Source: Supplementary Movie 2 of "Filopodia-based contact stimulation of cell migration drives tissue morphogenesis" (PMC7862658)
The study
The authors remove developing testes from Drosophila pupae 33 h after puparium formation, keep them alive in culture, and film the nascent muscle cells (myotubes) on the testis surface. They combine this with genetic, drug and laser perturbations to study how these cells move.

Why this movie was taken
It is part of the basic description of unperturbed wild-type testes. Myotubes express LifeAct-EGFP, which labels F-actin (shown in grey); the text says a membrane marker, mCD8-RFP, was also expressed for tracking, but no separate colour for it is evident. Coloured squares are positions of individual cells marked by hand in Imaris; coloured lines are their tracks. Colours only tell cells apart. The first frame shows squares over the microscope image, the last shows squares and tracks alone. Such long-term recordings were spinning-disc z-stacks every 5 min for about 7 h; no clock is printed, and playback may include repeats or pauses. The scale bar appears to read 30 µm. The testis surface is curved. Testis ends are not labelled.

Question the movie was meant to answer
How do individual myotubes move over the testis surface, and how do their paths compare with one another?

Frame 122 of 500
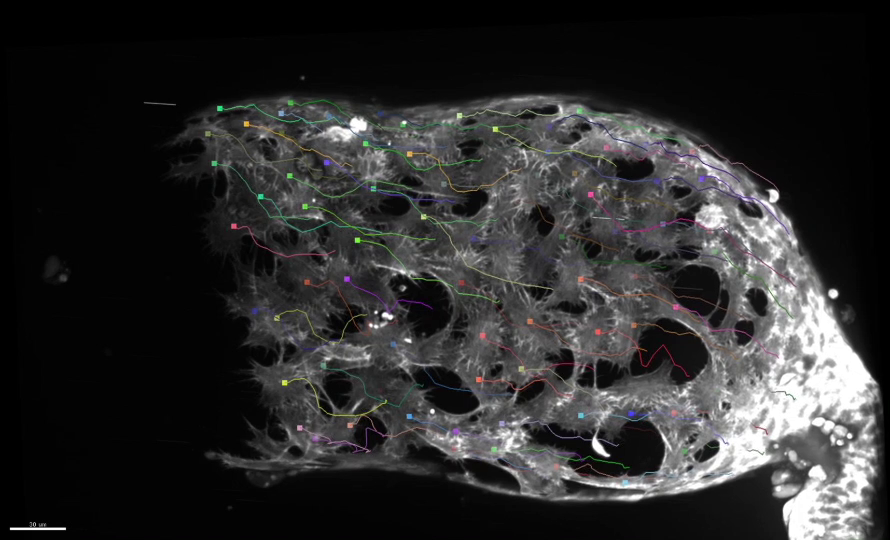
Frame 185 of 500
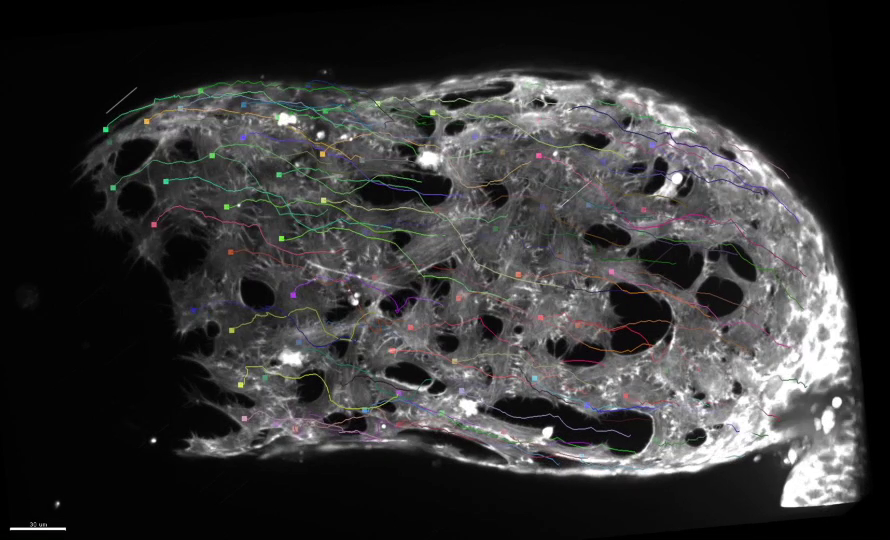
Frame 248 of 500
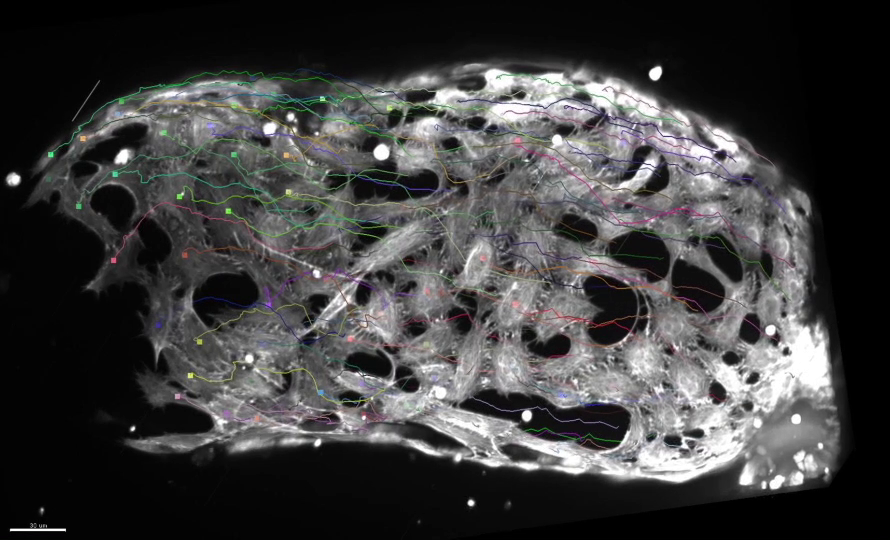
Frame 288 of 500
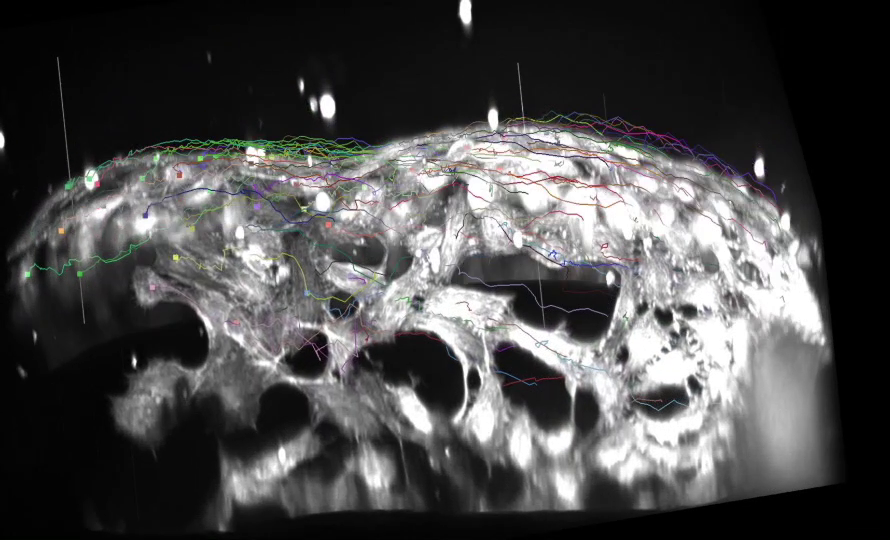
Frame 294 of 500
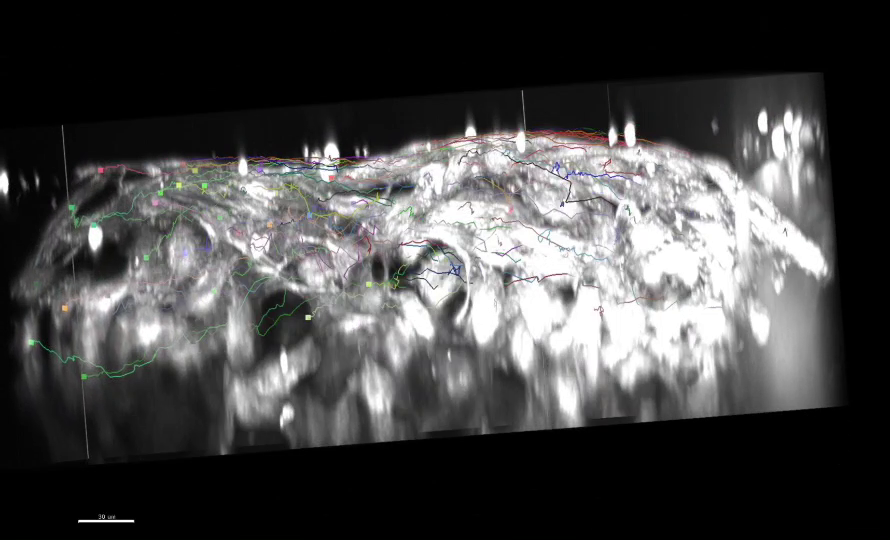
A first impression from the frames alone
The image volume appears to shift and tilt under nearly fixed track origins, so organ drift and basal thinning need rechecking. Seen: from about frame 143 the volume border cuts in and tilts, and by frames 229-271 the base ends at a straight slanted edge. The thin streak ahead of the front, which runs along depth in side views, moves steadily away from the base by very roughly 50 µm and changes angle, while the track origins stay within about 5 µm until frame 271. Inference: the streak is probably a fixed camera defect and the time points were registered with rotation. The organ sliding and rolling reported in the notes could then partly be registration residue. Part of the shrinking crowded basal zone could also be cropping by the volume border. This weakens the notes' claim that a basal reserve thins out.

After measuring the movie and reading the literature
Moving image border reflects drift-following display, not biology
In one fly-testis movie the sliding, tilting image edge most likely comes from a display that follows the drifting organ, as the authors' stated drift correction would; it crops part of the organ's base, but the bright crowded zone also shrinks where the view stays complete.

Over hours in culture a pupal testis can slide and turn while muscle cells crawl over it. To show crawling alone, the view must follow the organ, and the fixed microscope field then appears to move. This is most likely what Supplementary Movie 2 shows. The raw stacks and transforms could not be checked, and this is one testis.

At high gain the imaged volume is a grey box on black, and the space ahead of the cells holds many parallel streaks. From the side they run along the depth of the stack, as defective camera pixels repeated through every slice would. Five share one angle at frame 74 and turn together. The brightest, fitted in 84 of 84 time points, moves about 56 micrometres, with an inferred roll near 10 degrees. The bottom border tilts to 8.6 degrees. Streak position and tilt change rate at the same two times, which suggests keyframes, but fits with three breaks agree less well, and a simple flat rigid fit left up to 6 pixels.

The first reader is right about streak and border. The claim that track origins hardly move is too strong: two distinctive track shapes shift by about 10 to 16 micrometres, though an earlier, less reliable fit gave less. As these shifts differ from those of the box, the view probably moves over the raw volume without following the track frame exactly.

Does the base only seem to thin because the border cuts it off? Only in part. Inside a field that stays in the volume, the bright crowded area falls in 18 of 18 combinations of alignment, threshold and border inset, by 46 to 62 per cent with fixed thresholds. The share of the apparent loss due to cropping is uncertain, 20 to 69 per cent. Roll, focus and display could explain some of the in-field fall, and cells were not counted.

The source Methods state that Imaris reference frames were used for drift correction. The reported distance of about 130 micrometres far exceeds the on-screen track shift, though the accuracy of the correction itself was not tested. Figures 1, 2 and 4 and Supplementary Figs 2 and 3 do not discuss the border. None of the three other movies opened is a rendering of this kind, so repetition could not be tested.

Conclusion: a display consequence of a stated correction. Anyone counting basal cells should use only the field imaged throughout.

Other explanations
1. The streak is a real object. Against: at least 5 parallel streaks at frame 74 turning together, aligned with the volume depth. About 2%.
2. Volume resampled by registration, rather than a moving view over the raw volume. For: same look. Against: old tracks should stand still under a still camera, and they move. About 25%, counted within the 0.93; same practical consequence.
3. The apparent basal loss is all cropping. Against: in-field fall in 18 of 18 settings. For: the cropping share reaches 0.69 in one setting, and roll, focus and a blurred plug moving in could lower brightness without loss of cells. Cropping alone about 5%; cropping plus roll and focus, with no real change in cells, about 25%.
4. Tracks are mainly registration residue. Against: reported mean distance about 130 um, against a 10-16 um on-screen origin shift. But the accuracy of the reference frame was not tested. About 5%.

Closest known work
Nearest: PMC7862658 (source, opened): states reference-frame drift correction of these tracks. What is left is only a caution for reuse: the displayed volume border crops the base, and the on-screen track frame is not still.
PMC10022679 (Fast4DReg, opened in passages): drift in 3D movies and its correction; says rotation is not supported, unlike the rotating view here.
PMC5018081 (mouse kidney tracks, abstract only): manual ex vivo tracks with a bulk-movement correction; other organ.
PMC5769643 (opened in passages): earlier testis myotube migration work; no drift passage returned.
PMC11898445 (opened in passages): later testis myotube paper; Imaris used for nuclei counts, no drift passage returned.

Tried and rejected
Iterative closest-point and stepwise track fits disagreed: one gave overlay shifts of at most about 5 px, which would favour the first reader, and another gave -35 px. Near-parallel growing tracks let the fit slide, so I used template matching of distinctive shapes, whose two templates still differ from each other. Top-border fits failed once that border left the picture, and early right-border fits caught testis tissue. Rigid fits on two or three streaks were unstable. Faint streaks are mostly lost after frame 172, with 0-1 detections at frames 190-256, so agreement among streaks is shown for frames 74-157. A check failed on syntax. The single 42% cropping share is not kept as an estimate after a check.

